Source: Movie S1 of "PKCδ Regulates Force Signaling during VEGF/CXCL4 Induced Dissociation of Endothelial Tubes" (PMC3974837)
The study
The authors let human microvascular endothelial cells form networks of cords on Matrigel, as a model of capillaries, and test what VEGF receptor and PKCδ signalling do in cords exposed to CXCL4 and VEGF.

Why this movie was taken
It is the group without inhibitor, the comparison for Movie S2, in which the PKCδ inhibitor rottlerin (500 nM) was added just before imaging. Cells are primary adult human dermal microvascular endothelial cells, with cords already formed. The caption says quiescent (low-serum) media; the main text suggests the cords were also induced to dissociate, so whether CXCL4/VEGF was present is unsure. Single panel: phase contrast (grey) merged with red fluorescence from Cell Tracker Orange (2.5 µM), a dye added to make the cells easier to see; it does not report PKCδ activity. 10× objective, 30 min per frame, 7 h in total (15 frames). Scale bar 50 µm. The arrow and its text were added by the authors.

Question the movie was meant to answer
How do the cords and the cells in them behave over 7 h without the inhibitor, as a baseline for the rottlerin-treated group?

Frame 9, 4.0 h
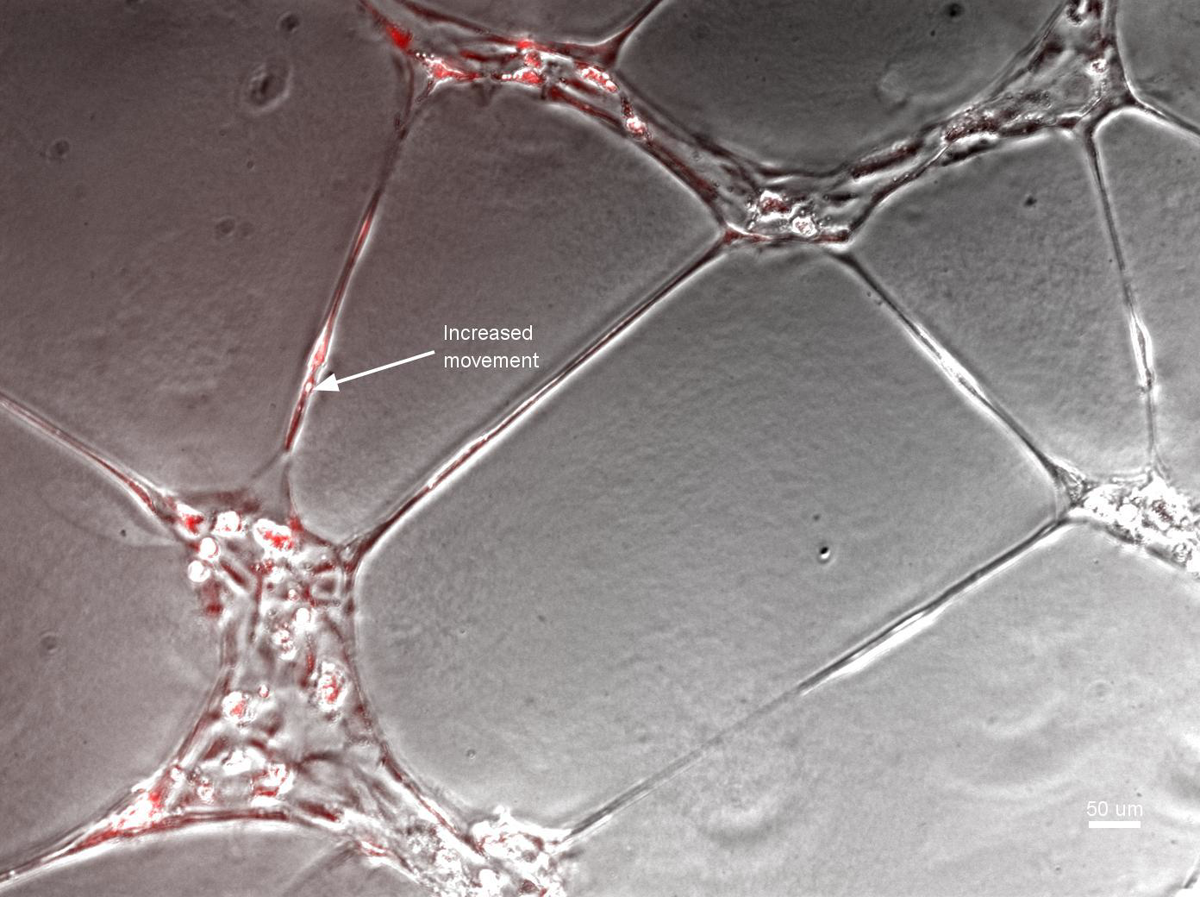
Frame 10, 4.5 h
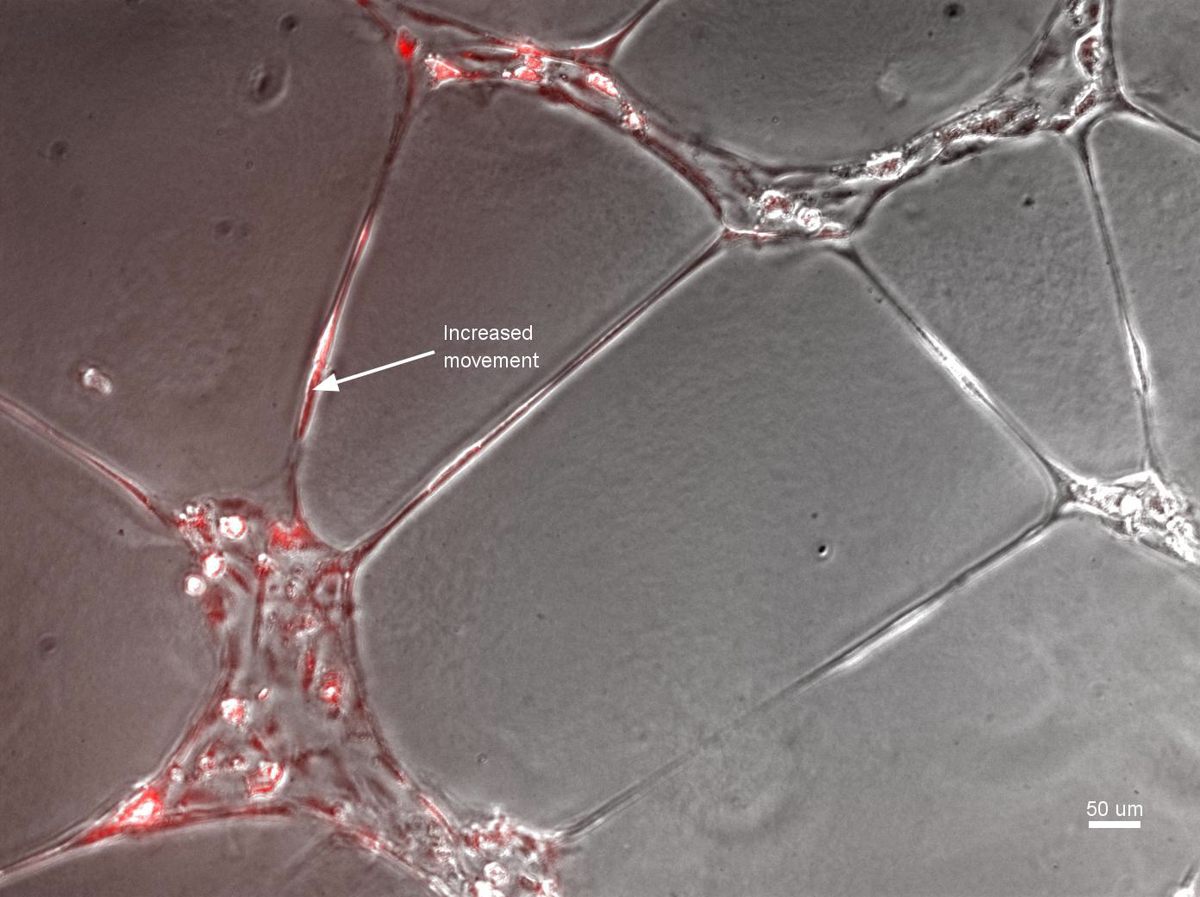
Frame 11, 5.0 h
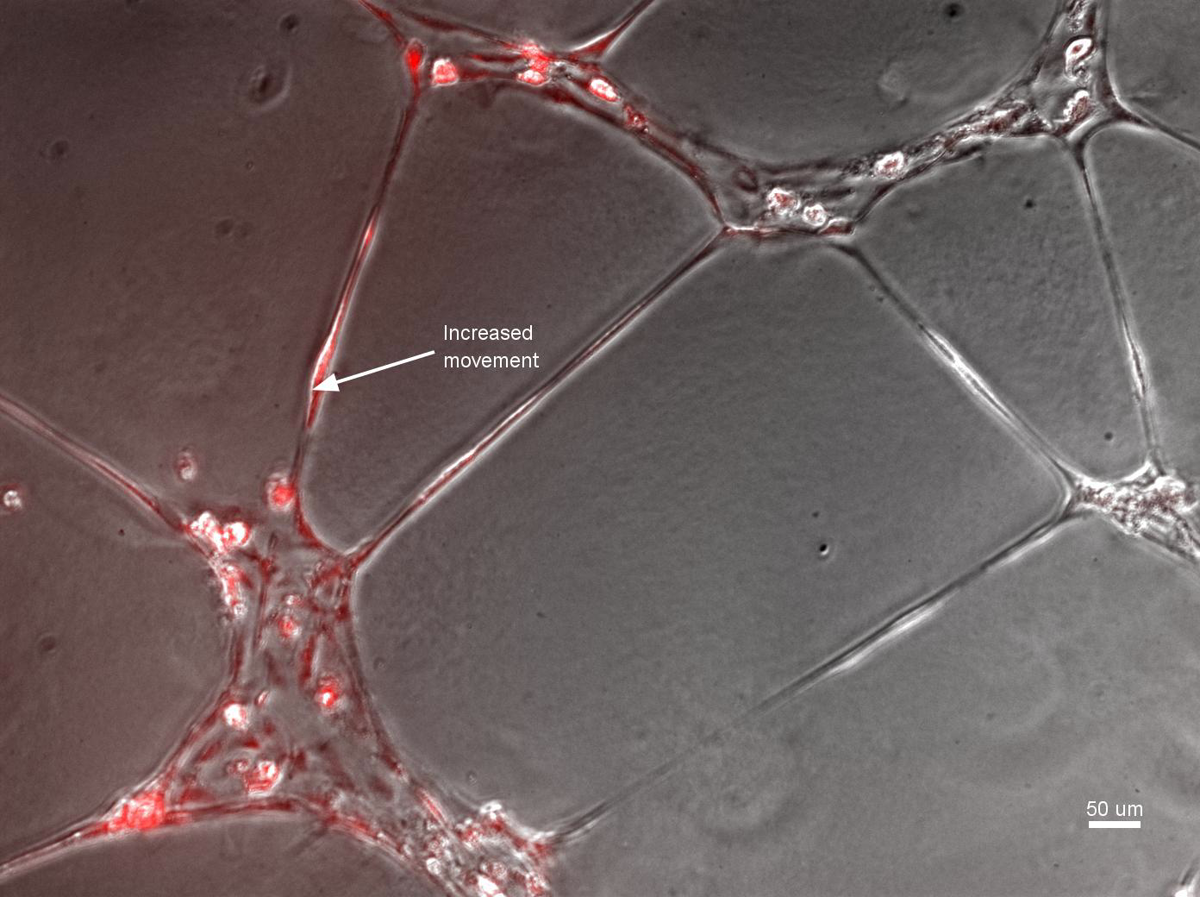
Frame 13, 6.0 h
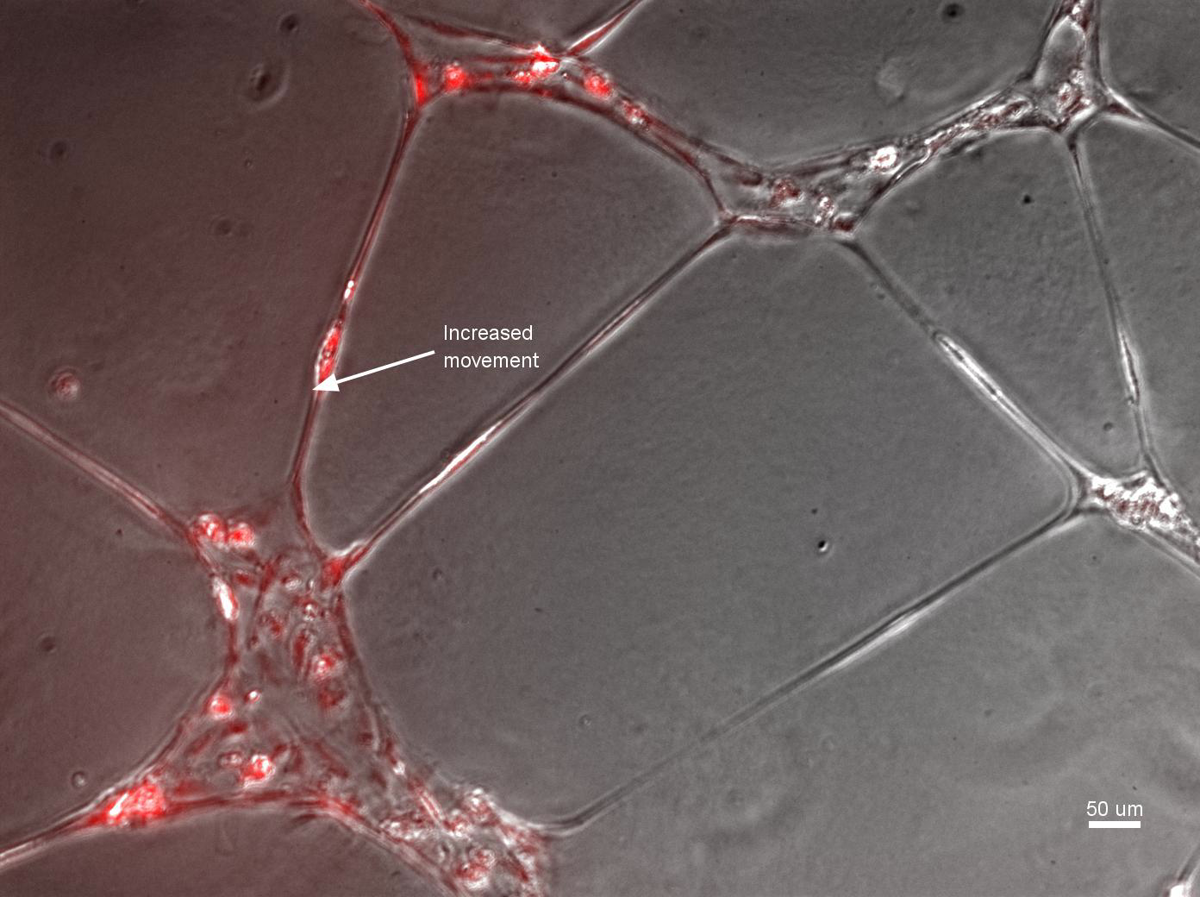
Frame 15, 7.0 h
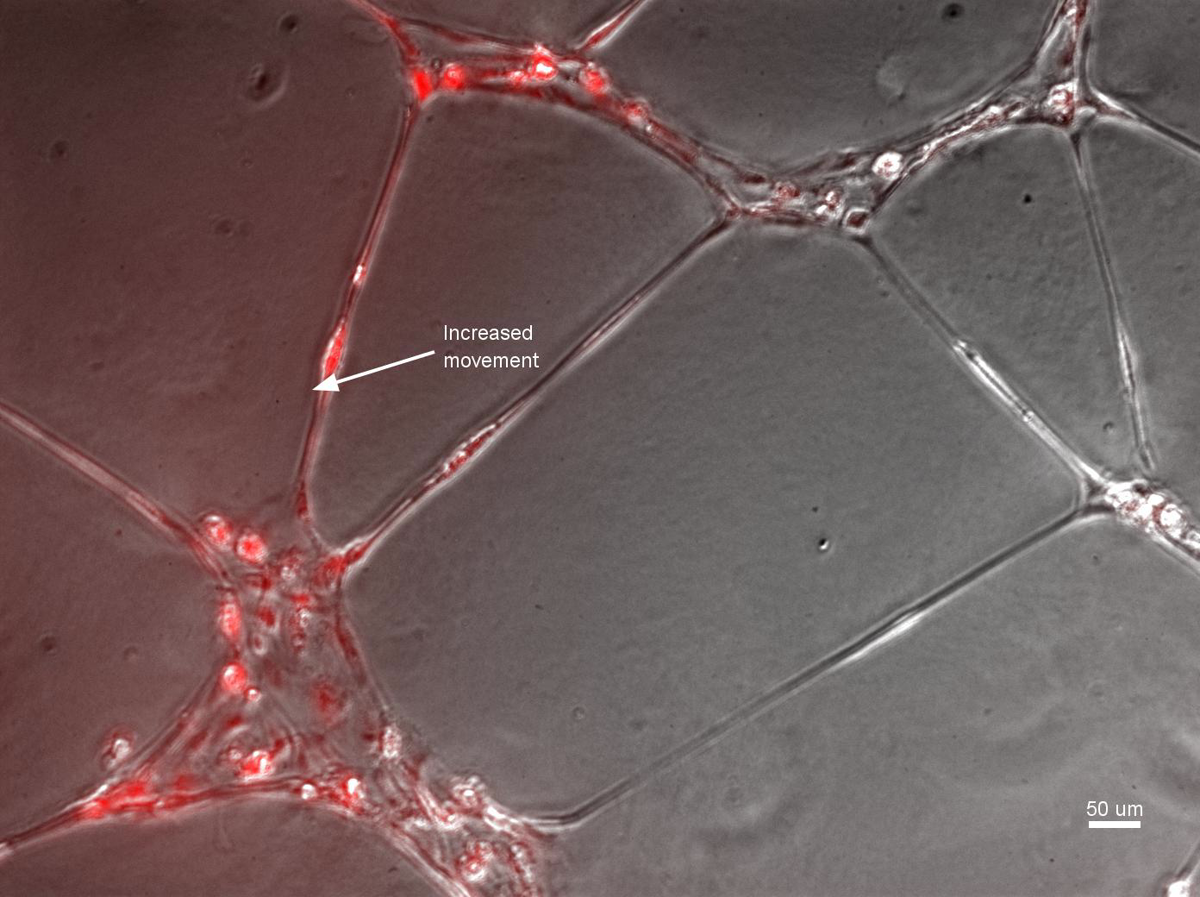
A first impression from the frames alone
A labelled cell moves into a weakened anchorage as the cord's middle cell retracts. The labelled cell of the upper left node enters the junction after it had thinned to strands, sends a process down the cord and broadly rejoins it. The timing raises the possibility that loss of load or a vacated contact attracts a neighbour, so that the network repairs itself. One event cannot separate attraction from chance migration or node contraction carrying the cell.

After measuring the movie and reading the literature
Neighbour cell refills a thinning endothelial cord foot
When the cell holding one end of a cultured blood-vessel-like cord balled up and let go, a neighbouring cell moved into the thinned spot and it thickened again, but this was seen clearly at only one of three emptied cord ends, so nothing shows that the gap attracted the cell.

What is missing comes first. To say that a weakened foot attracts a neighbour, entry must be commoner at emptied than at intact feet. A small unblinded census does not show that. Of three dyed feet in Movie S1 that lost their foot cell or its dye, a labelled body entered one, a process but no tracked body refilled one, and nothing evident entered the third, whose cord held anyway; the only unemptied dyed foot also gained label. In Movie S2, 0 of 4 dyed feet were refilled, though the only one vacated was vacated in the last frame. Ablation and finer sampling cannot be done here.

The event itself is real. Endothelial cords are held to their nodes by a foot where one or a few cells bridge node and cord. At the upper foot of the arrowed cord a Y-shaped dyed cell, B, does this until frame 6. Between frames 6 and 7 it withdraws into the node, leaves beaded retraction fibres and rounds up. Foot dye falls from 382 to 59 and 29 units while mid-cord dye hardly changes. Two pale strands remain. Neighbour A, nearly still in frames 4-7, then advances 10-16 px per frame through frame 13, about 65 µm in 2.5 h, and stops at the branch. The link is broad again by frames 12-13. A is not merely carried: over frames 8-15 it moves (+31,+58) px against (+3,+9) for B and about 6 px for debris.

The first reader's coupling is wrong. The cord's middle cell recedes in frames 1-6 and then hardly moves. The cell that vacates the foot is another, moving into the node, so new loss of load fits the timing poorly.

Against a causal link, A moved as fast in frames 1-4 with the foot intact, partly with the contracting junction. My reading is ordinary migration in a remodelling network, perhaps freed by B's departure. The departure and the advance are seen; the cause, the owner of the new process and any mechanical repair are untested.

The source paper reports only whole-cord displacement for this movie (Fig 3); Figs 1, 2, 4 and 5 show other experiments. The nearest work I opened reports narrow Matrigel links that break and retract; retreat into neighbours is known in vessel regression. One refilled foot is what remains as new: a minor case of known remodelling, worth a test over many feet.

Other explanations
1. Recruitment by the vacated contact or lost load, about 12%. For: start within one frame of B's withdrawal, stop at the branch. Against: A moved 9-14 px/frame in frames 1-4 with the foot intact; 1 of 3 emptied feet got a body, and an unemptied foot gained label. Load loss is the weaker form: the middle cell's retraction ended by about frame 6.
2. Pure coincidence, with migration or streaming unrelated to the foot, about 18%. For: a second red patch follows A's path, (362,0), (383,15), (397,28) in frames 10-12, then falls back to (391,23); cells move and round up throughout. Against: stall-then-go and stop at the branch.
3. Node contraction carries A, about 7%. Against: frames 8-15 A moves (+31,+58) px, B (+3,+9), another node spot about (+12,+5), debris about 6 px. It may explain much of A's motion in frames 1-4.
4. Dragging by B through retraction fibres, about 3%: fibres link them in frames 7-9, but A ends below B.
5. Focus, exposure or dye artefact: does not explain A's change of position or the frame 6-8 dye loss; does affect late brightness.

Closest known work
Nearest that I opened: PMC6834294 (passages), Matrigel patterning including microvascular endothelium. Same: contractile network whose long narrow links thin; cells and matrix co-move; links 'eventually break and retract'. Different: here one thinned link was refilled, by a cell moving relative to its node. That single event is all that is left as new.
PMC4401640 (passages): in vessel regression cells retract and migrate into neighbouring segments. Same as B's withdrawal; different, the link here survives.
PMC12074657 (passages): in vitro networks remodel by branch merging and lacuna closure, cells move over each other; network level only.
PMC6594931 (abstract opening in search results only, checks, not opened): endothelial 'cell mixing' and overtaking in sprouts; different setting.
PMC7411154 (passages): junction remodelling and a static network assay; less close.
PMC3064399 (single-cell tracking in microvascular networks, by its title): could not be opened; may well contain this.

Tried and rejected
Against my reading: the left-cord foot lost its labelled cell (2141 in f2 to 280 in f6, x 155-170) with no body seen to enter and no dye recovery (246-496), yet the cord held, so entry is not needed for survival. The diagonal foot gained label without being emptied. A was motile before the event. The patch behind A fell back. In S2 a foot cell also stayed or brightened at an intact foot (row d).
Rejected causes: drift (debris about 6 px), exposure at frame 6-7, middle-cell retraction as trigger.
Limits of the census: ten windows in S1 and nine in S2; windows 4 and 5 lost their foot by drift, 6 and 7 overlap, and 4-7 and 9 carry almost no dye, so they could not be scored. The thin lower-right strand (window 8) shows no evident entry but its dye is poor (25 falling to 3-6). Foot counts were unblinded. Phase-texture width not used because frame 9 contrast dominates. S3 has a cord tip on a thin thread with no arrival in the sampled frames over 80 min. Nine literature searches found no report of foot-cell replacement on Matrigel; weak evidence of absence.

